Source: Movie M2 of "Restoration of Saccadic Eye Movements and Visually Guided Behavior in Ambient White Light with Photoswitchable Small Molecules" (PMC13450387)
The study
The authors make small photoswitchable molecules ("prosthe6") that act on mGlu6, a glutamate receptor of retinal ON bipolar cells, and test them in animals with photoreceptor damage.

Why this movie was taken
It belongs to the optokinetic reflex assay, which scores eye movements made in response to moving lines. Zebrafish larvae were blinded by brief exposure to high-intensity light, immobilised in 6% methylcellulose and filmed from above under a cool white LED. A conical carousel of alternating mirrors and windows around the larva, turning at 11 rpm, projects moving bright and dark stripes. Blinded larvae were tested before and after a droplet of compound (for example prosthe6-12). The first and last frames look like different recordings; whether they are untreated and treated, and what the coloured bars mean, is unsure. There is no fluorescent marker. The label "x1" probably means real-time playback. Strain, exact age and scale are not given.

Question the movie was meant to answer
Do the eyes of blinded larvae move when the stripes rotate, how, and does this differ between the recordings shown?

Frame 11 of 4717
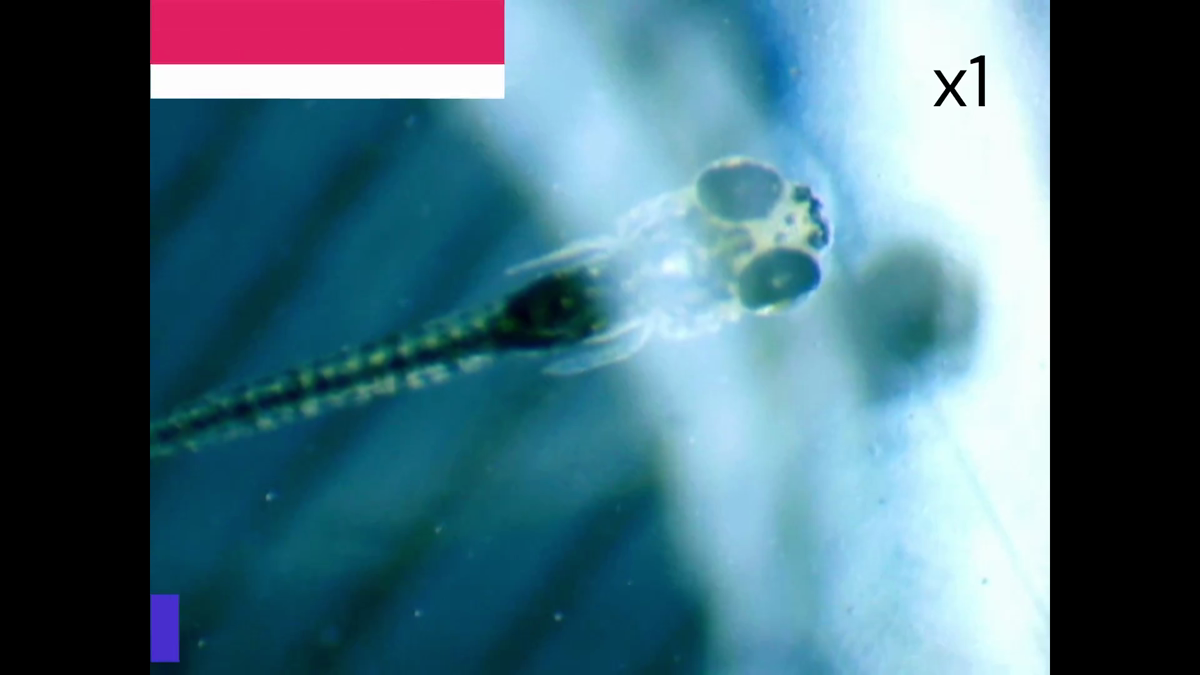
The optokinetic reflex is about to be tested in a zebrafish larva whose photoreceptors were damaged by intense light. In an intact retina, photoreceptors release glutamate in the dark, which activates mGlu6 on ON bipolar cells and, through a G protein, keeps their TRPM1 cation channels closed (shown in mouse, PMC4756708). Light reduces that glutamate, the channels open and the cells depolarise. Ganglion cells carry motion signals to the pretectum, which drives brainstem oculomotor neurons and the eye muscles: the eyes follow the stripes slowly, then flick back with a fast reset.

Losing photoreceptors removes the light-controlled glutamate signal, but the bipolar cells and downstream circuit may survive. A photoswitchable mGlu6 ligand could make the receptor itself respond to light, so tracking would suggest that this pathway again carries usable motion information.

Here the larva lies straight in methylcellulose, seen from above, with its pectoral fins folded back along its trunk. Both eyes are large and darkly pigmented, largely from the retinal pigment epithelium, which says nothing about photoreceptor survival. They sit roughly parallel to the body, without strong convergence. The bright band across the head and trunk is probably fixed background light or glare rather than a projected stripe. One frame cannot show eye movement, and the treatment state is not established.

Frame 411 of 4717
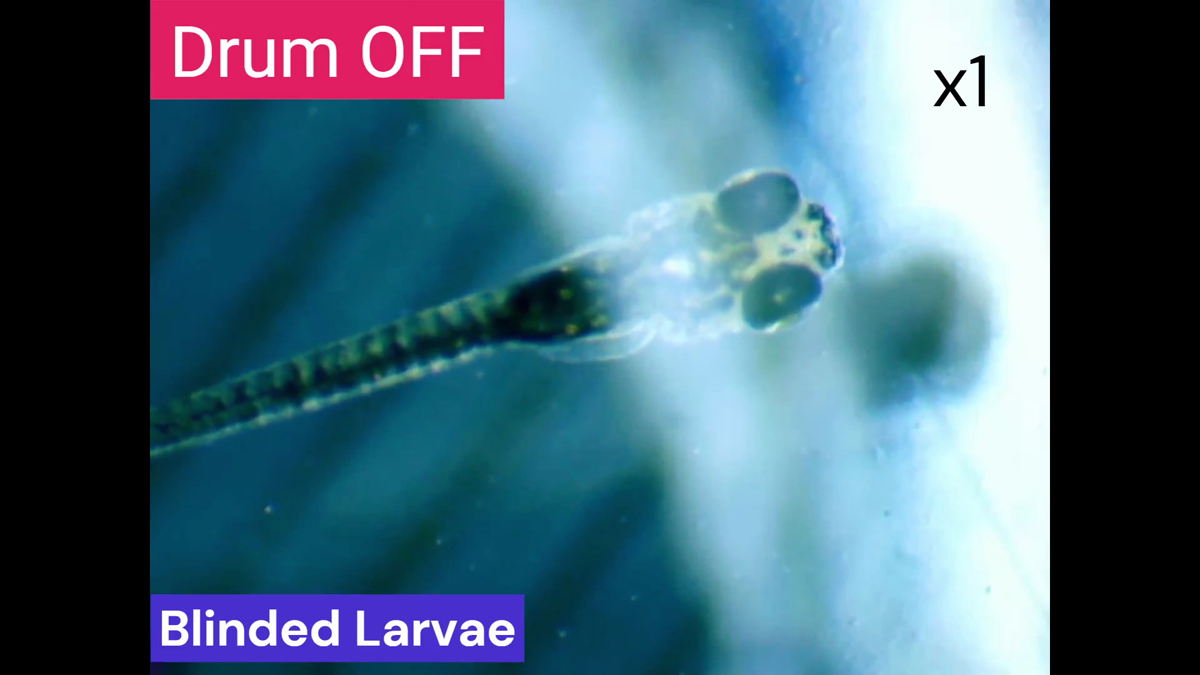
The blinded larva still moves its eyes with the drum off, so this stretch measures spontaneous oculomotor activity rather than tracking. Early on, both eyes turn about 10° to the larva's right and stay there for more than 200 frames. They then turn together by almost 30° to its left and slide back about 5°, quickly at first and then more slowly. In other larval zebrafish kept in the dark, hindbrain circuits generate such back-and-forth saccades without a moving stimulus, with held gaze between them (PMC8260785). The slow return fits a leaky integrator circuit that lets the held position decay. The oculomotor neurons and eye muscles therefore appear to work, so failure to follow stripes later would point to a sensory loss. Neither isolated turns nor this rightward slide should be counted as restored vision.

The trunk also slowly rolls, exposing more of one flank's segmented muscle. With drifting particles in the methylcellulose, this is probably passive settling. The label confirms blinding; no compound is named, so this is probably the untreated baseline.

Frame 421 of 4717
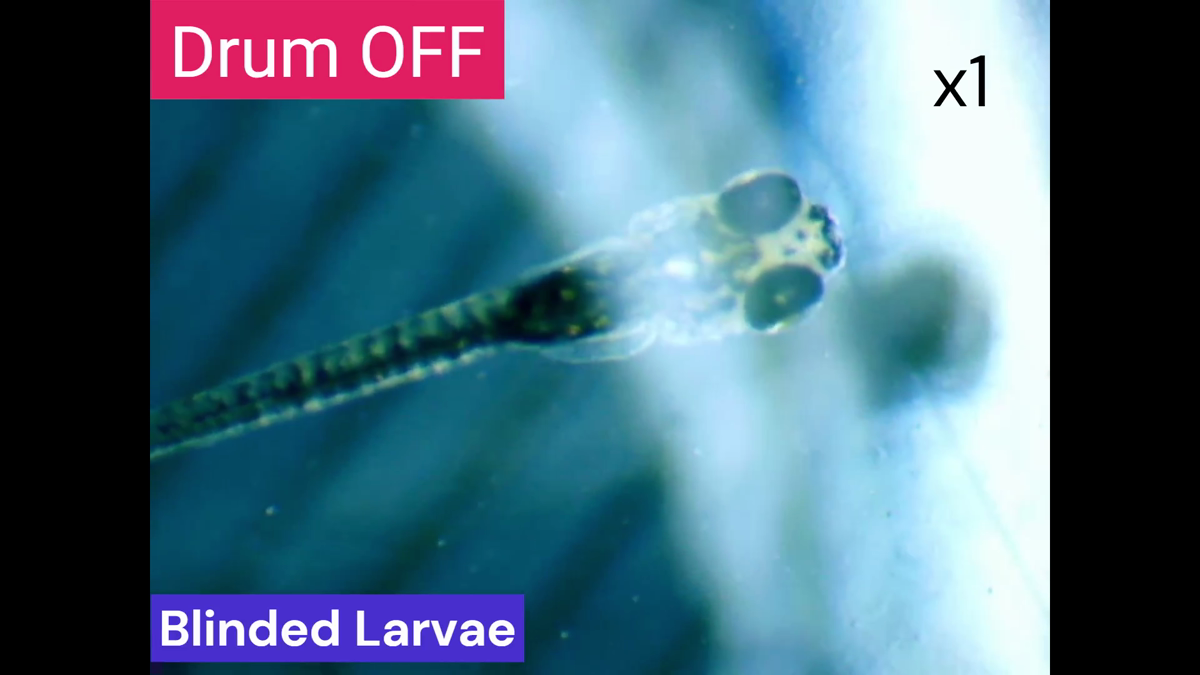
The blinded larva holds its gaze almost still over these ten frames, with no new saccade and no slow sweep of either eye. Both eyes keep nearly the same angle to the head. The small forward displacement is shared by the eyes, snout and nearby particles in the methylcellulose, so it is probably drift of the medium or preparation rather than action of the eye muscles.

This looks like a pause between spontaneous movements. In other larval zebrafish, the hindbrain integrator sustains firing in the oculomotor and abducens motor neurons, keeping steady tension on the eye muscles between saccades; that probably applies here, though the eyes could also simply be near their resting position. With the drum off, such stillness is expected in sighted and blind animals alike, so this brief interval says nothing about photoreceptor or ON bipolar cell function.

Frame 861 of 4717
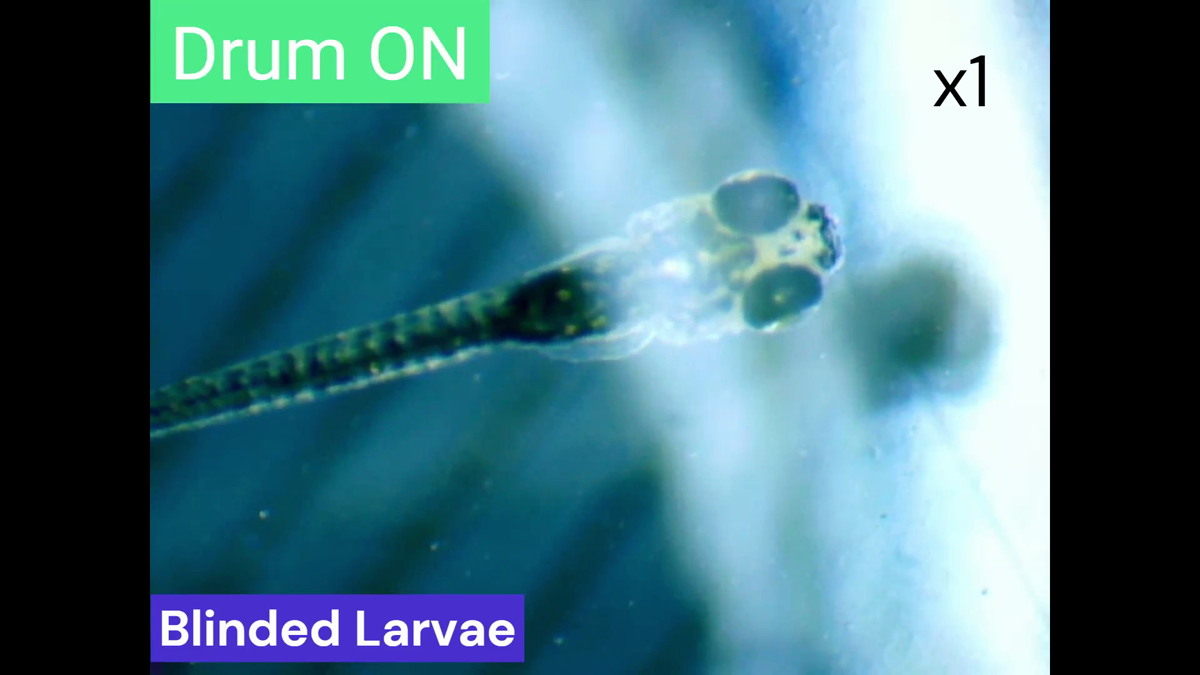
The blinded larva continues to make spontaneous eye movements while the drum is off. Gaze first slides several degrees back from its leftward position. Midway through the interval both eyes then turn about 15° together to the larva's right, stay there for some 120 frames, and turn back leftward by nearly 20° before the drum label changes. Because the left and right eyes turn in the same sense and the head barely moves, these are probably conjugate gaze shifts from the hindbrain saccade circuit. The muscles and motor neurons for both directions still work. Gaze slides a few degrees further rightward even while it is held on the right, so the integrator probably leaks toward a resting position on that side rather than toward the midline. This slow rightward bias exists without any stripe motion, and later tracking must exceed it.

The drum is now labelled on, but the bands behind the larva do not move and so cannot reveal rotation. The eyes stay on the same slow course as before the label, and no tracking can be scored yet. The tail has swung slightly toward the larva's left without bending sharply, more like continued settling in the methylcellulose than a swimming attempt.

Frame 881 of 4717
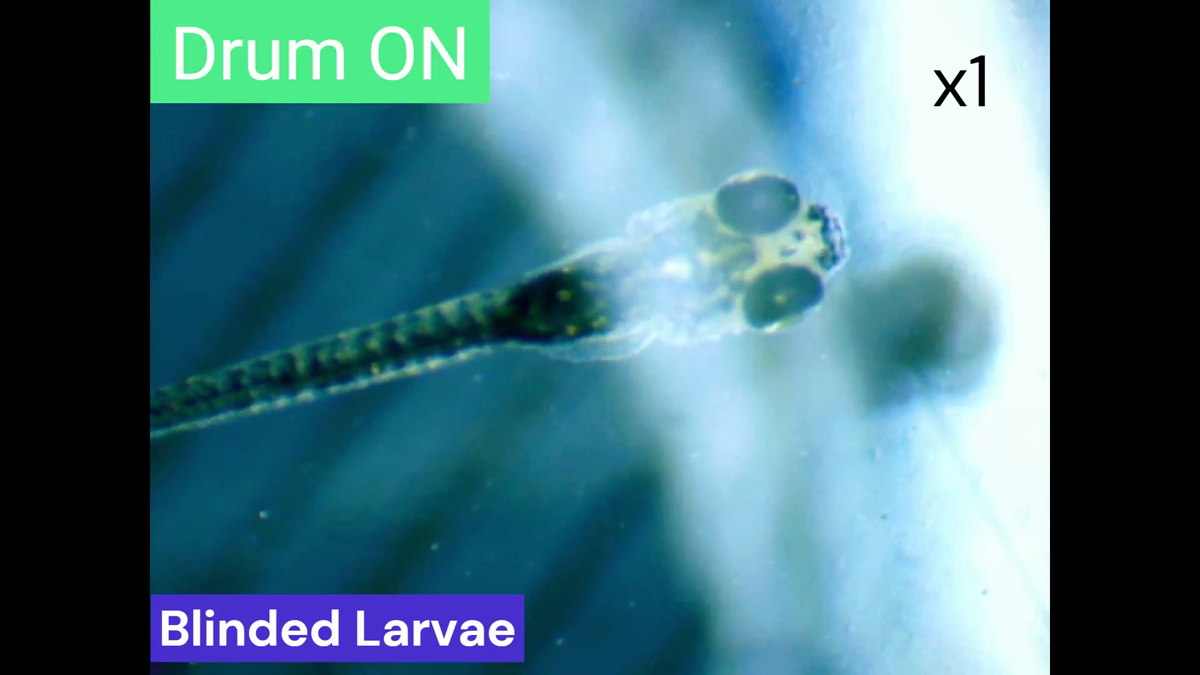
The blinded larva holds its gaze through this short interval, with no slow sweep or fast reset in either eye. Both eyes keep their angle to the head within about half a degree. The left eye edges slightly forward, but the snout moves by about the same amount, so this is probably a tiny head shift in the methylcellulose rather than eye muscles rotating the eye.

This stillness says little about vision. The bands behind the head and trunk belong to the fixed background, so they cannot show whether stripes are already passing the eyes. In other larval zebrafish, direction-selective ganglion cells and the pretectum need image motion to drive following. The slow phase is gentle even when the retina is intact: in the companion recording of a non-blinded larva in this apparatus, the eyes follow by only about 2° in twenty frames. The lack of a visible sweep here fits lost motion signals, but the interval is too short to test photoreceptor function or mGlu6 signalling well.

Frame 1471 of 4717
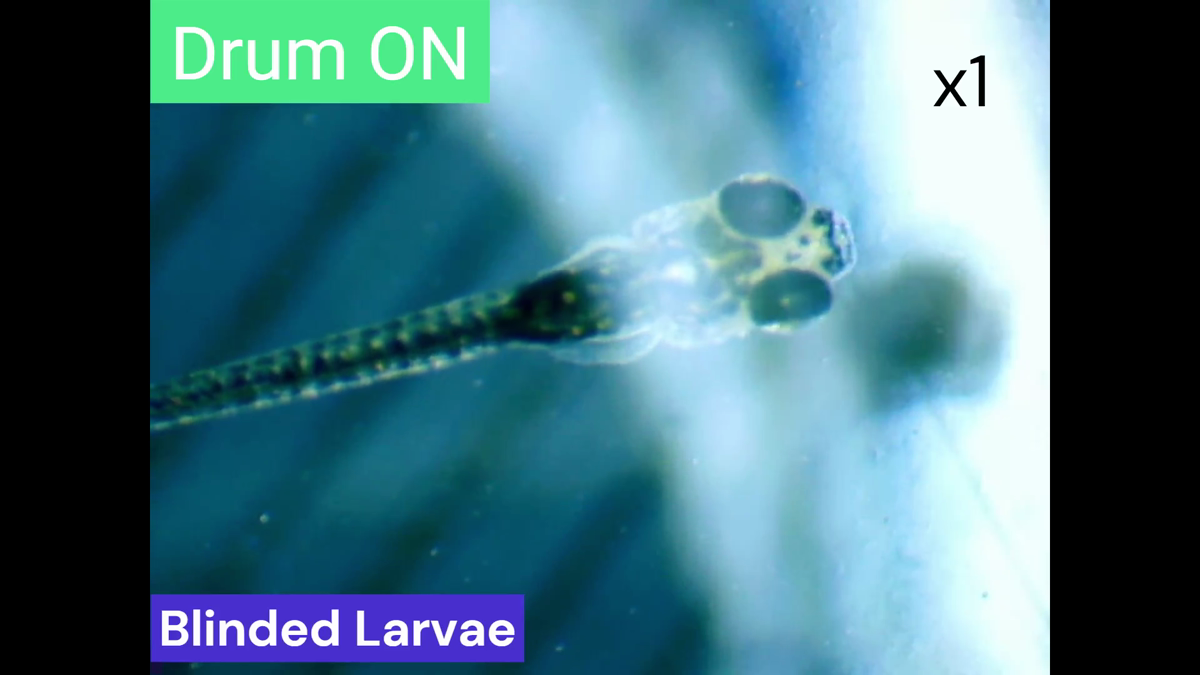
The blinded larva's eyes swing together to its left, ease back about 6°, then turn right and stay there before swinging about 33° left and back right again. The head barely turns, so the eye muscles drive these shifts. The strictly alternating directions and held positions, each lasting roughly 130–180 frames, resemble the drum-off activity and probably come from the hindbrain saccade and integrator circuits.

The slow movements between turns are also unchanged. From the left, gaze slides rightward by about 4° per 100 frames and slows as it goes; from the right, it hardly moves. That is how the eyes behaved with the drum off, and it fits an integrator leaking toward its resting position. The non-blinded companion larva does something different: its eyes sweep rightward at a steady 10° or so per 100 frames, and nearly every fast turn is a leftward reset. That sawtooth is absent here. Weak residual tracking hidden under the leak cannot be fully excluded, but little motion information seems to reach the pretectum. Eye movement alone is therefore not evidence of photoreceptor or ON bipolar cell signalling.

The slight forward shift of the head is probably passive drift in the methylcellulose.

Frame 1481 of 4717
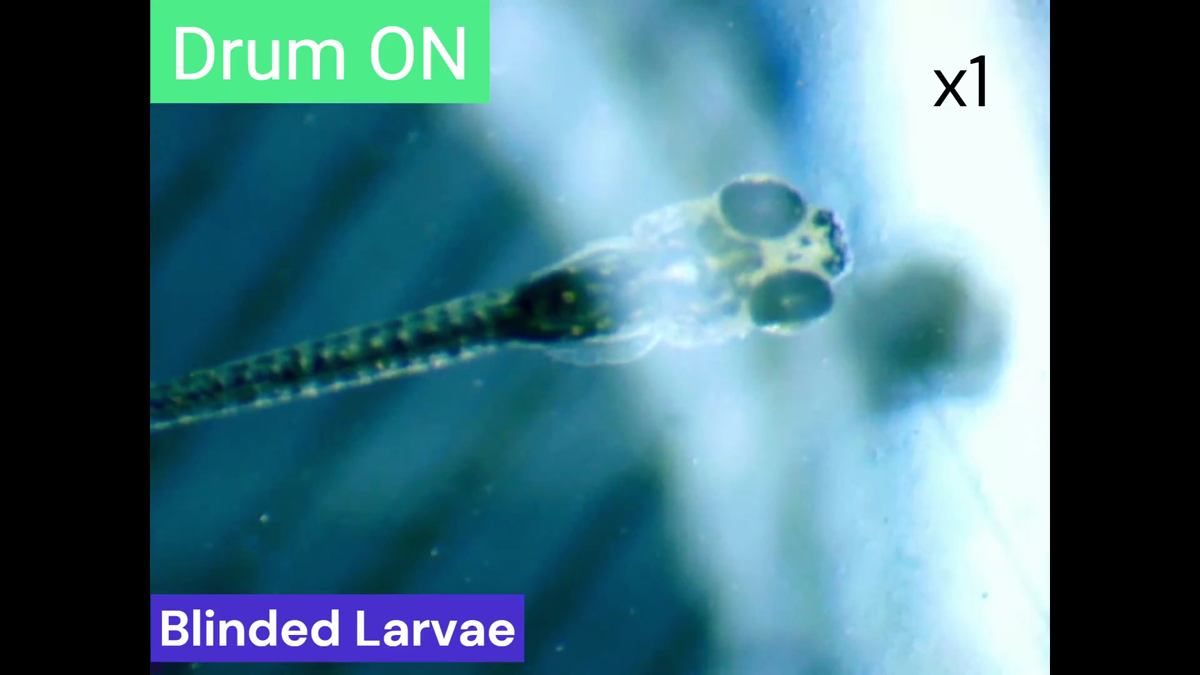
The blinded larva holds its gaze near the rightward position it last reached, even though the drum is labelled on. Both eyes keep almost the same angle to the head, with any rotation about a degree or less. The hindbrain integrator probably sustains the motor neuron firing that holds the eyes there.

Unlike the earlier drum-off pauses, this stillness bears on vision, but only slightly. At 11 rpm the stripes should sweep about 66° per second, so ten frames at an ordinary video rate would carry them past by more than 20°. Sighted larvae follow stripes this fast only very partly: the non-blinded companion larva turns its eyes by about 1° in ten frames. A slow phase of that size would be at the limit of what can be seen here. The hold is what damaged photoreceptors, no longer controlling glutamate at mGlu6, would be expected to give, but a sighted larva could look much the same over so short a time.

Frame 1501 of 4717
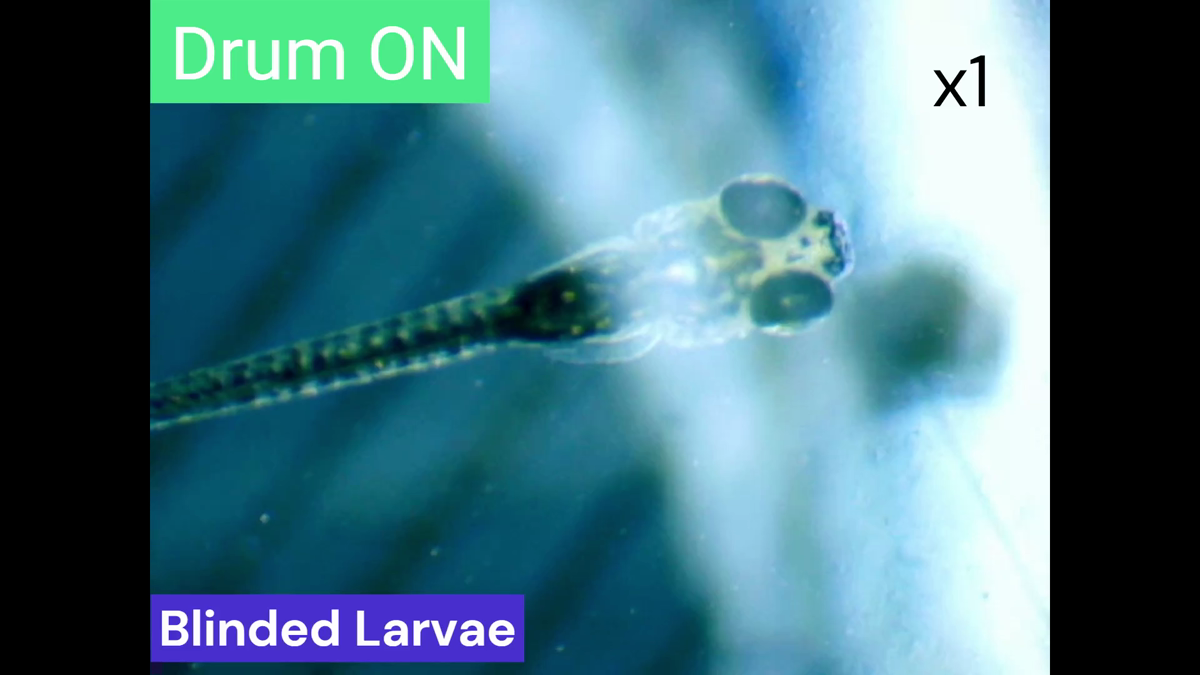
The blinded larva goes on holding its gaze to the right while the drum is on. Both eyes keep their angle to the head to within about a degree, with no saccade and no sustained sweep; only small shifts shared by the eyes, snout and surrounding medium occur, so the eye muscles are not turning the eyes. Steady firing of the abducens and oculomotor neurons, maintained by the integrator, would keep the right eye's lateral rectus and the left eye's medial rectus contracted at this level.

At an ordinary video rate some 45° of stripes should have passed. The non-blinded companion larva would have followed by about 2° in this time, so the missing drift is a small point in favour of lost retinal motion signalling, not a decisive one.

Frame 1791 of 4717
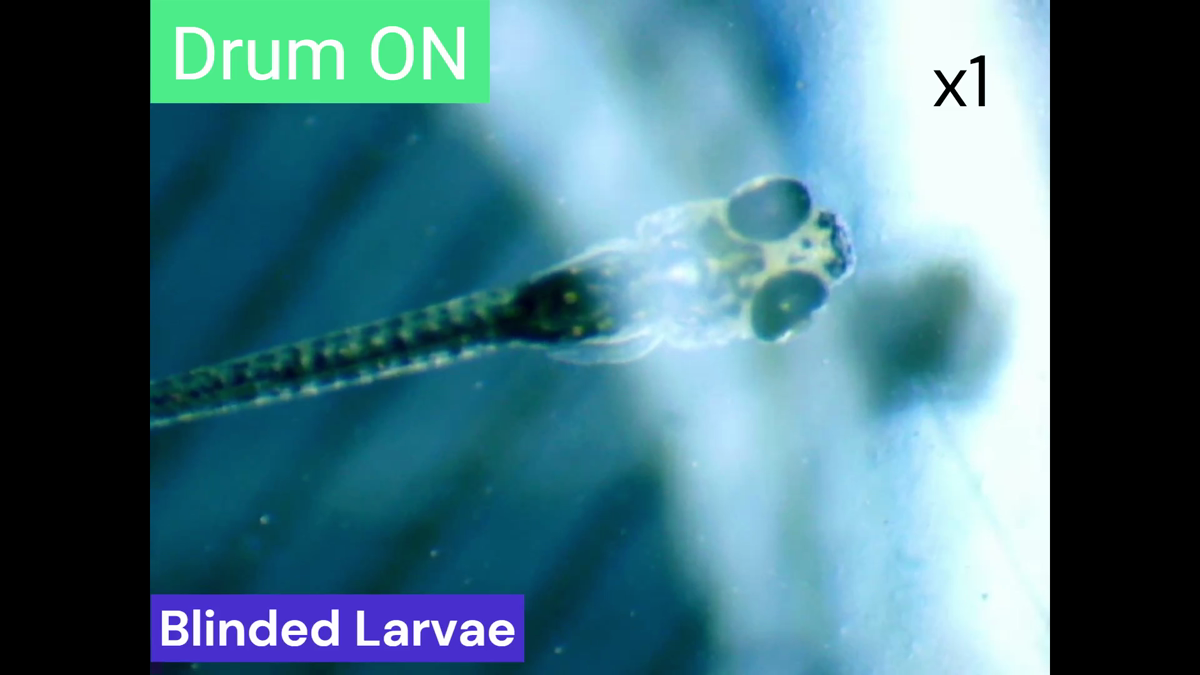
The blinded larva holds its gaze to the right, then makes one large conjugate turn to its left while the drum is on. Both eyes keep nearly the same angle for well over half the interval, swing left by about 32°, and then slide about 5° back toward the right over the remaining hundred frames. The snout and skull pigment barely move, so the eyes turn within the head, which would require the left lateral and right medial rectus muscles.

A hold, a jump and a slow partial return probably reflect a spontaneous saccade followed by integrator leak, as in the drum-off period. At an ordinary video rate the rightward hold lasts about six seconds, more than one drum revolution, yet gaze moves by only a degree or two; a sighted larva's eyes would have swept some 20° and been reset. The slide after the leftward turn runs at 4–5° per 100 frames, close to its drum-off value. Both strengthen the case that little motion information leaves the retina.

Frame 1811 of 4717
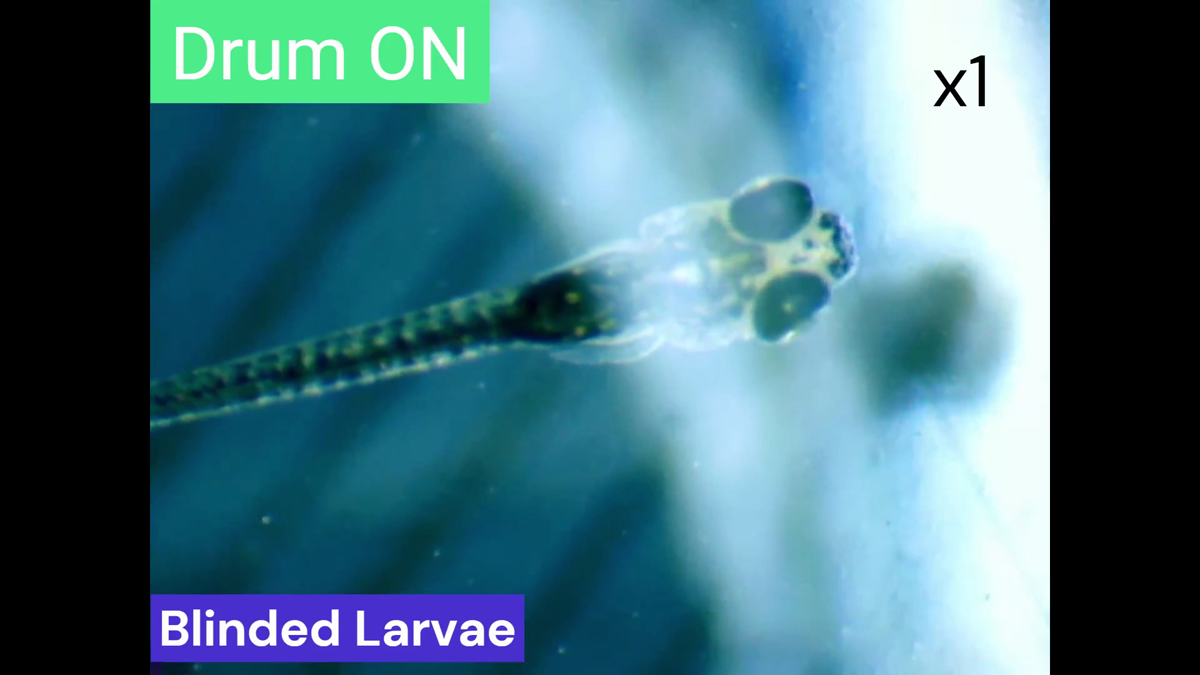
The blinded larva keeps its gaze near the leftward position reached by the last large turn, with no fast reset while the drum is on. Both eyes rotate only about a degree rightward relative to the head. Partway through, the eyes, snout and particles in the methylcellulose all jump a little together and then mostly return, so this is probably a mechanical jolt rather than eye muscle action.

At an ordinary video rate the stripes should have advanced roughly 45°. The small rightward slide matches the leak seen after leftward turns with the drum off, so it needs no visual drive. Stripe motion in one direction should pull the eyes the same way at the same speed from either side of centre, whereas this larva's gaze slides from the left and stays almost fixed on the right. That is what a leaky integrator would do, with little retinal motion signal reaching the pretectum. It adds modest support for lost vision, though the interval is under a second.

